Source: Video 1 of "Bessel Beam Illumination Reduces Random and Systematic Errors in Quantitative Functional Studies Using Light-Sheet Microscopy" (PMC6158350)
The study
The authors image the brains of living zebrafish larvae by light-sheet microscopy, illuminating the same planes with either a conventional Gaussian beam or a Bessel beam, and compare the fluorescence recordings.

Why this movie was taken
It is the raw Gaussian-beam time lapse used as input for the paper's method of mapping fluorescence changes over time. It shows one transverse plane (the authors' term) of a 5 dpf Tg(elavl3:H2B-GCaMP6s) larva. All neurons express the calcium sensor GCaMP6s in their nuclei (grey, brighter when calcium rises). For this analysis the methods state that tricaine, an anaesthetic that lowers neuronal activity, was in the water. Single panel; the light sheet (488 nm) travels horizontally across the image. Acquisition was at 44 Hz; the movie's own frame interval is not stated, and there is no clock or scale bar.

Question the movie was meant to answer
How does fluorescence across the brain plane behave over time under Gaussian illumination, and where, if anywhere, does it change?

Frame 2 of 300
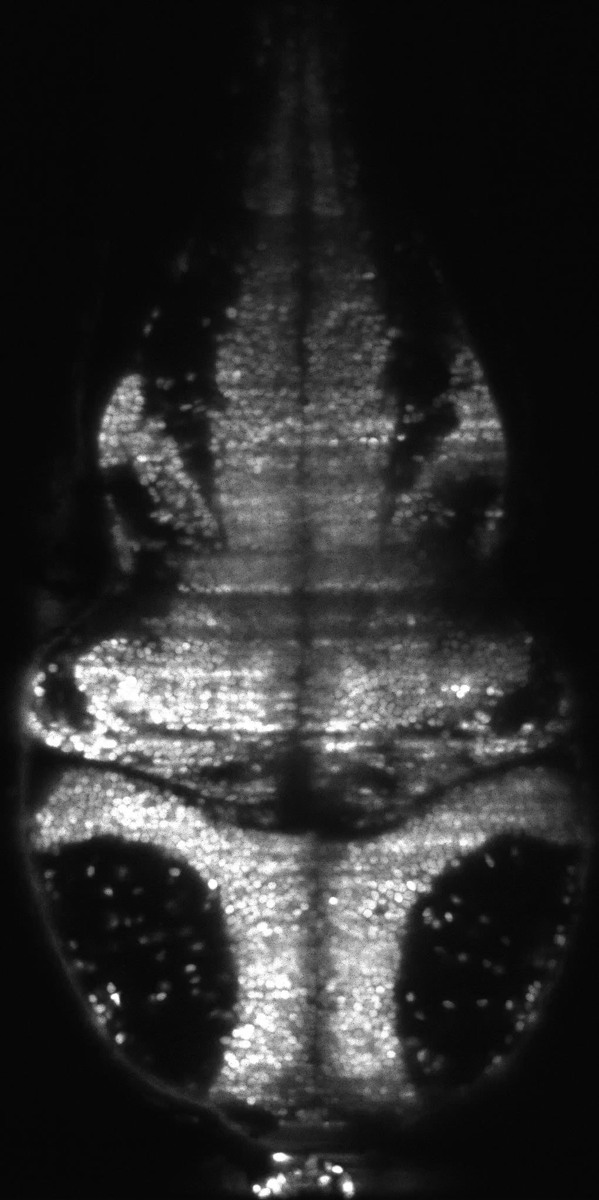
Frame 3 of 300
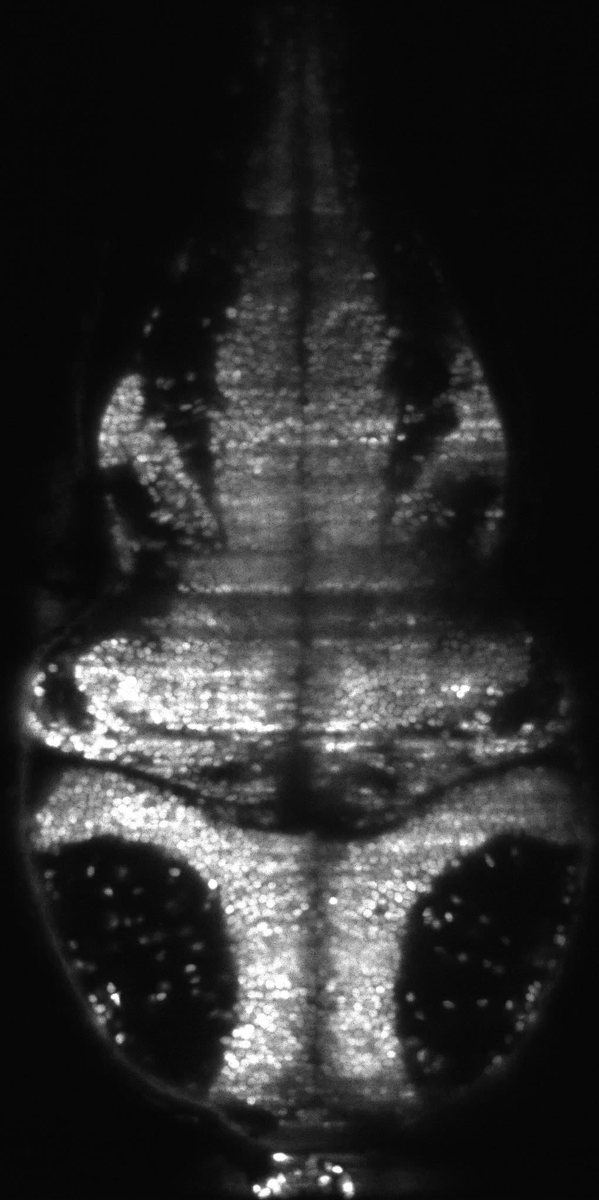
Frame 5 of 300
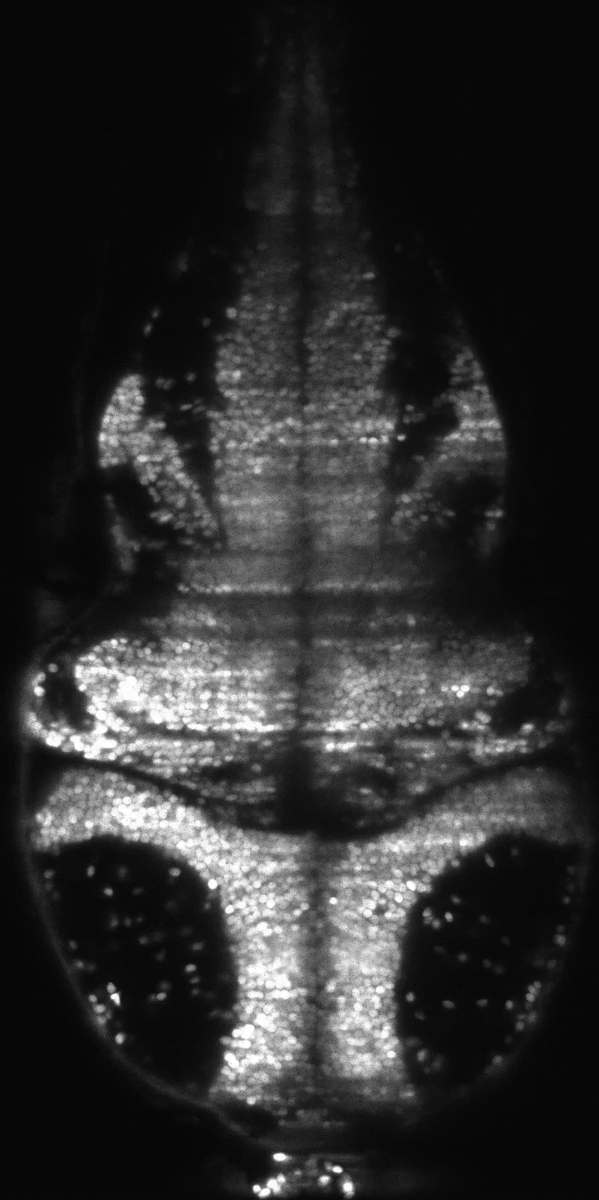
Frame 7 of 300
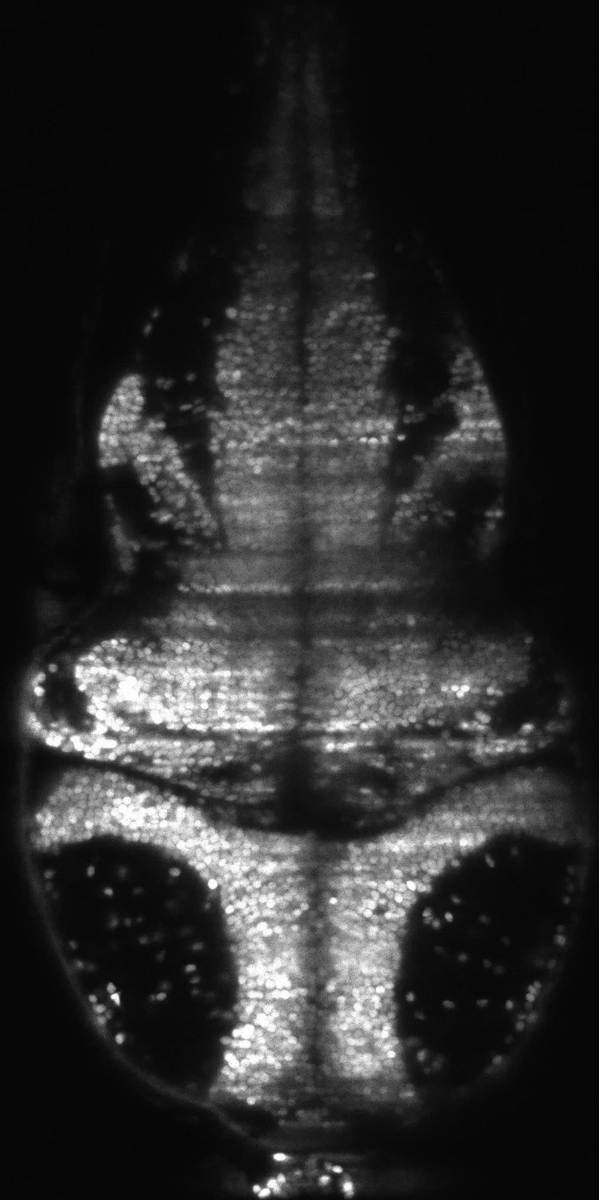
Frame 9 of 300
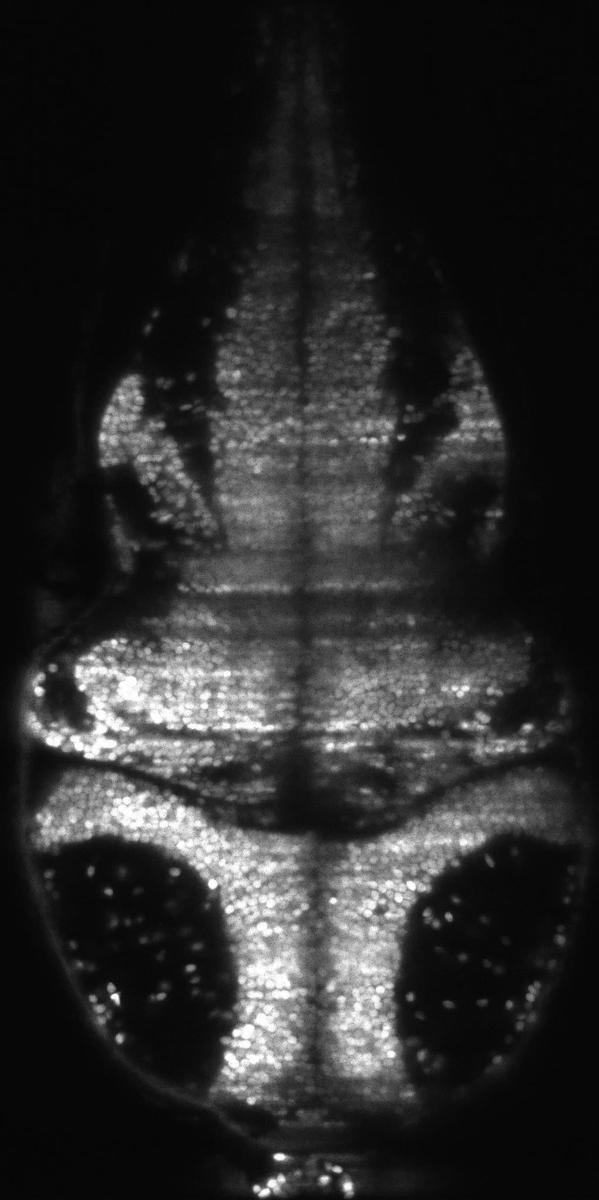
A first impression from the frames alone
Medial but not lateral cerebellar neurons dim bilaterally to a plateau after recording starts. Frames: medial cells are 15 to 18% down by frame 15 and 22 to 24% by frame 59 on both sides, then almost flat. Lateral cells on the same light path lose only 6 to 10%. A shared light path and stationary nuclei argue against shading, motion or uniform bleaching. Inference: either a medial cell class held higher calcium in the dark or after laser onset and then relaxed, or the sensor in these cells is in a state, such as more calcium-bound, that photoswitches more. The time constant (about 20 frames) is close to that of the rostral midline group (about 30) although the amplitude is much smaller. That would fit one shared onset-triggered process acting on different fractions of sensor.

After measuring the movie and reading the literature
Some midline cerebellar cells dim when laser starts
When the blue imaging laser comes on, about a third of the cerebellar cells measured near the midline in one larva lose roughly a quarter of their glow within half a second, probably because the light changes the sensor itself; why these cells and not their neighbours is not known.

What caused this dimming is untested: the files contain no calcium-insensitive label, no dark-gap or power series, and only one larva shows the effect. The dimming itself is real. When the recording starts, 58 of 165 measured medial cerebellar nuclei lose more than 15% of their fluorescence, against 14 of 192 lateral ones; later windows give no medial nuclei. The first reader's percentages hold, but 'medial cells' is too broad: dimming nuclei sit beside stable ones on the same light path, in two roughly mirrored patches. Nuclei do not move.

The Bessel recording, presumably of the same larva, repeats the patch: 81 of 151 medial and 13 of 207 lateral. Of 61 matched medial nuclei, 19 dim in both, 19 in only one and 23 in neither. Lateral and hindbrain responders do not repeat, 0 of 110 and 0 of 229, so the finding is limited to the medial patch.

Most of the fall takes 0.24-0.35 s if frames are 44 Hz as the methods state, depending on fit window. In the paper's active larva, transients of the same nuclear sensor fall far more slowly: median 2.8 s, and only 1 of 354 below 0.64 s, with injected 0.3 s decays recovered 200 of 200 times. That comparison comes from another larva and plane, at a frame rate taken from the methods. Still, a real fall in calcium is unlikely to appear so fast. The simplest account is that light changes the sensor. Unmodified GCaMP6s is known to dim in cyan light at high calcium, brighten at low, and recover in the dark, and both recordings here begin undimmed.

Whether calcium chooses the cells is a weaker claim. A calcium-loaded nucleus might be expected to stay brighter than its neighbours, and these do not: 20 of 51 in the Gaussian movie and 4 of 23 in the Bessel movie are brighter at plateau. Uneven sensor levels could hide it, but the result counts against. No significant dependence of speed on local light was found either. Another study finds cerebellar activity not significantly reduced by tricaine in this line, which permits but does not show a calcium-loaded subset.

The rostral midline group, perhaps pineal, loses about 85% more slowly and may have another cause.

The source paper does not report onset dimming in the text searched or the figures viewed, including S3 and S4. The sensor property is known; what remains new is a fast, cell-selective case in a living brain, and a caution about the first second of such recordings.

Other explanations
1. Photochemistry selected by something other than calcium (pH, redox, expression, fast-bleaching autofluorescence): about 30%, part of the 70%; the plateau brightness result favours it. 2. Real calcium fall at laser onset (opsin-driven or visual): about 20%. Against: 0.24-0.35 s is faster than nearly all falls seen with this sensor, and tricaine; but a different larva and plane supplied that comparison. May contribute to the slower rostral group, which could be pineal (position only). 3. Shading, motion, focus, display scaling: about 5%; row neighbours stay flat and the patch repeats under a different beam. 4. Permanent bleaching: about 5%; both recordings start undimmed and the loss stops at a plateau, but order is unknown. Uniform bleaching explains only the shared 6-10% loss. 5. Noise: excluded for the medial patch by the late windows; not excluded for lateral and hindbrain responders, which do not repeat.

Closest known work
Nearest, opened: PMC8986857, unmodified GCaMP6s is photochromic, negative at high and positive at low calcium, recovering in dark. Same sensor and light colour; differs in being protein and HeLa cells, with 0.18 s (saturated) and 0.50 s (calcium-free) quoted for engineered variants on another instrument, so the numbers are not directly comparable. Opened: PMC7492087, rsCaMPARI calcium-dependent off-switching read by light-sheet in zebrafish, engineered protein, seconds. Opened: PMC11458748, same line with tricaine: cerebellar activity not significantly reduced (p=0.76; 112% of baseline is not a shown increase); discards first 5 min because laser startled larvae. Abstract only: PMC4575167, PMC5987426, PMC3679003. Left as new: sub-second, nucleus-selective onset dimming in a medial cerebellar patch of one living larva.

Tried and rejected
Drift, duplicates, saturation. Late-window null: no medial nuclei. Tau against row illumination: no significant relation. Plateau brightness as support for calcium load: came out against; a check's 115 vs 96 grey levels did not match rows. A check's transient times: biased against fast events, redone with injections. Gaussian vs Bessel tau as dose test: not decisive, local irradiance unknown. Frame 1 to 2 brightening as positive photochromism: rejected, uneven exposure. Lateral responders as part of the finding: dropped, 0 of 110 repeat. Equality of medial and rostral taus: not supported. Cell class: not testable without markers.

